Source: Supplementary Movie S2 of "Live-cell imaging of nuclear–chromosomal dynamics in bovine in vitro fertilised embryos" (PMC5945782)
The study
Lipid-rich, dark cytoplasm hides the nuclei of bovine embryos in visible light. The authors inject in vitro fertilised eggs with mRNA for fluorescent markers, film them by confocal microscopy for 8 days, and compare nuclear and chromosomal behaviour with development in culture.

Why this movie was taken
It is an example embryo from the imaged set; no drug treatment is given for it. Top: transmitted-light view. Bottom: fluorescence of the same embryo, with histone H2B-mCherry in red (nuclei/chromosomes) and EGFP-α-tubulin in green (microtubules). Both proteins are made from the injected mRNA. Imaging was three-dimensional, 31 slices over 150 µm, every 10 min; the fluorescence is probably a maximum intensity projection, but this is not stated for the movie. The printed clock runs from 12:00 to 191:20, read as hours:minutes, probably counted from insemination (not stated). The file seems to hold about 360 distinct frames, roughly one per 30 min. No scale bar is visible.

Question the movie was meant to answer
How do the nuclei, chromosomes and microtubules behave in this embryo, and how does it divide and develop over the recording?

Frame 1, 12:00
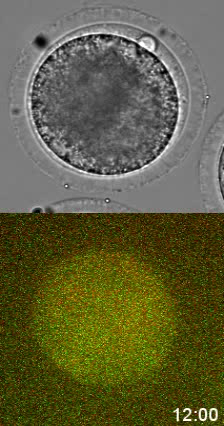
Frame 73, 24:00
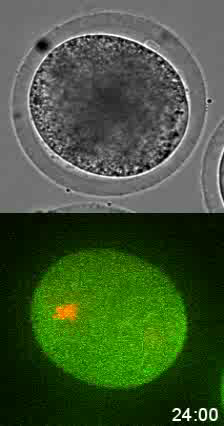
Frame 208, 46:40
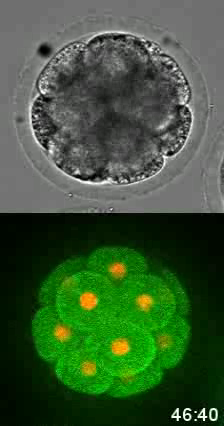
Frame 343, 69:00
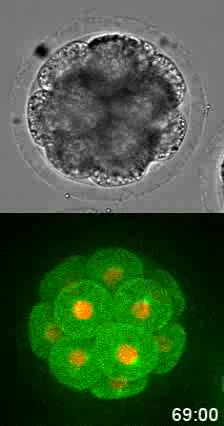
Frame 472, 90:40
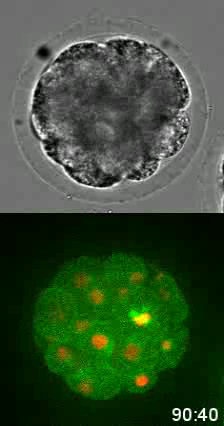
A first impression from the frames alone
A lobed third chromatin body before direct cleavage could indicate polyspermy or failed meiosis. At 17:00 the larger H2B mass has a bright part and a second attached body, and at 22:00 it is V-shaped; with the distant mass, this gives up to three chromatin bodies in one cell. The notes explain direct cleavage (one cell to at least three between 25:40 and 26:00) by unfused parental spindles. Extra sperm bring extra centrosomes, and tripronuclear zygotes are known to cleave directly into three or more cells, so polyspermy is a competing cause that the notes do not consider. A fragmented pronucleus or retained polar-body chromatin would look the same. Lipid scattering may also distort the shape of one normal pronucleus.

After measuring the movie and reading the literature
Three-nucleus cow zygote splits straight to four
Before its first division this one cow egg holds a lobed chromatin mass plus a separate distant one, both enter division, and the paper already presents this movie as an egg with three or more pronuclei that cleaves straight into four cells.

No test that could settle the cause is possible from this file. Counting pronuclei needs the z-stack, and origin needs sperm, centriole or haplotype data. What follows concerns one embryo.

The first reader saw a lobed chromatin mass and a distant second mass before this zygote cleaves, and suggested polyspermy or failed meiosis as an overlooked cause.

The sighting holds. The masses lie 80-90 pixels apart. The larger has a bright and a dimmer part, becomes V-shaped by about 22:00, and rounds up by 25:00. With one mask, its solidity is below 0.960 in 27 of 27 frames, as for S4's known pronuclear pair (36 of 39), but in only 4 of 42 single-nucleus frames. Frames of one object are not independent. Half of 12 dim single-nucleus measurements are equally distorted, but none of 18 as bright as this mass, so scattering alone is unlikely.

Some measurements went the other way. Peak counting finds two bodies in 3 of 35 time points. Gaussian fits failed their control. Eccentricity overlaps with single nuclei. The notch is small and keeps one direction in 9 of 10 late time points; it does not rotate as I first wrote.

Both masses are compact by 25:00. At 25:40 two red spots stand on the remote side, one weak, suggesting that this mass divides in its own right. Local tubulin is slight and inconsistent at the remote mass. Cleavage follows by 26:00; three nucleated cells are clear and the fourth is only an outline. The one usable control, S4, has no remote mass and makes two cells.

The best reading is three pronuclei, two uniting and one dividing apart, about 80%. This rests mainly on the authors, who cite this movie for it. They also report multi-PN in 39 of 82 multi-divisions against 16 of 287 normal cleavages. Two pronuclei on distant spindles remain possible.

Where the extra genome came from is untested here. In another bovine study 21 of 25 haplotyped multipolar divisions carried distinct paternal haplotypes, and one filmed three-pronuclear zygote used two spindles and made four cells. Polyspermy is therefore likely, but inferred; a retained polar body is not excluded.

The three-pronucleus explanation is in the source paper and its class was followed up elsewhere. Interest is low.

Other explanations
1. Two pronuclei only, one lobed or fragmented, on distant private spindles: about 13%. For: distant dual spindles in 19% of bovine zygotes screened for monospermy or diploidy (PMC8563290); 43 of 82 multi-divisions in the source were not multi-PN; a projection cannot count envelopes; peak counts do not resolve two. Against: the authors cite this movie for multi-PN; shape matches S4's pair.

2. Retained polar body or failed meiosis as the extra pronucleus: about 15%; a cause of the same three-PN state, so it competes with polyspermy, not with the best reading. For: one embryo in PMC9528162 had an extra maternal genome by meiotic error. Untested here: a polar-body-like vesicle is visible at 12:00-14:00, but first and second polar bodies cannot be told apart.

3. Scattering or depth distorting one nucleus: about 7%. For: 6 of 12 dim single-nucleus measurements are equally distorted, and from 17:20 the largest notch points the same way (94-109 degrees) in 9 of 10 time points, so I withdraw the earlier statement that the notch turns. Against: the mass is bright, and 0 of 18 equally bright controls are distorted. Depth loss probably explains the remote mass fading.

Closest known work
Nearest: PMC5945782 (opened), the source: same embryo and same reading; origin of the extra genome left open.

PMC9528162 (opened): bovine zygotes with H2B-mCherry. Of 55 filmed, 4 divided multipolar; two of the 4 had three pronuclei, and one of these formed one biparental and one mono-parental spindle and cleaved into four cells. Separate haplotyped embryos point to polyspermy as main driver. Differs: other embryos, filmed up to 12 h.

PMC8563290 (opened): distant dual spindles in bovine zygotes, basis of rival 1.

PMC11180787 (search only, not opened): human two-pronuclear zygotes cleaving to three cells.

Left as new: nothing beyond pixel measurements of a published movie.

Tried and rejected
Peak counting: weak, two peaks in 3 of 35 time points here and 7 of 24 in S4's known pair. Two-Gaussian fits: failed the negative control, 10 of 10 single nuclei preferred two parts. Eccentricity: overlaps with single nuclei. Notch direction: did not show rotation, claim withdrawn. Automatic nucleus detection at all depths: mostly background and clock digits, replaced by listed positions. Ploidy from integrated red: 53669 against 13091 at 25:00, not used because of depth loss.

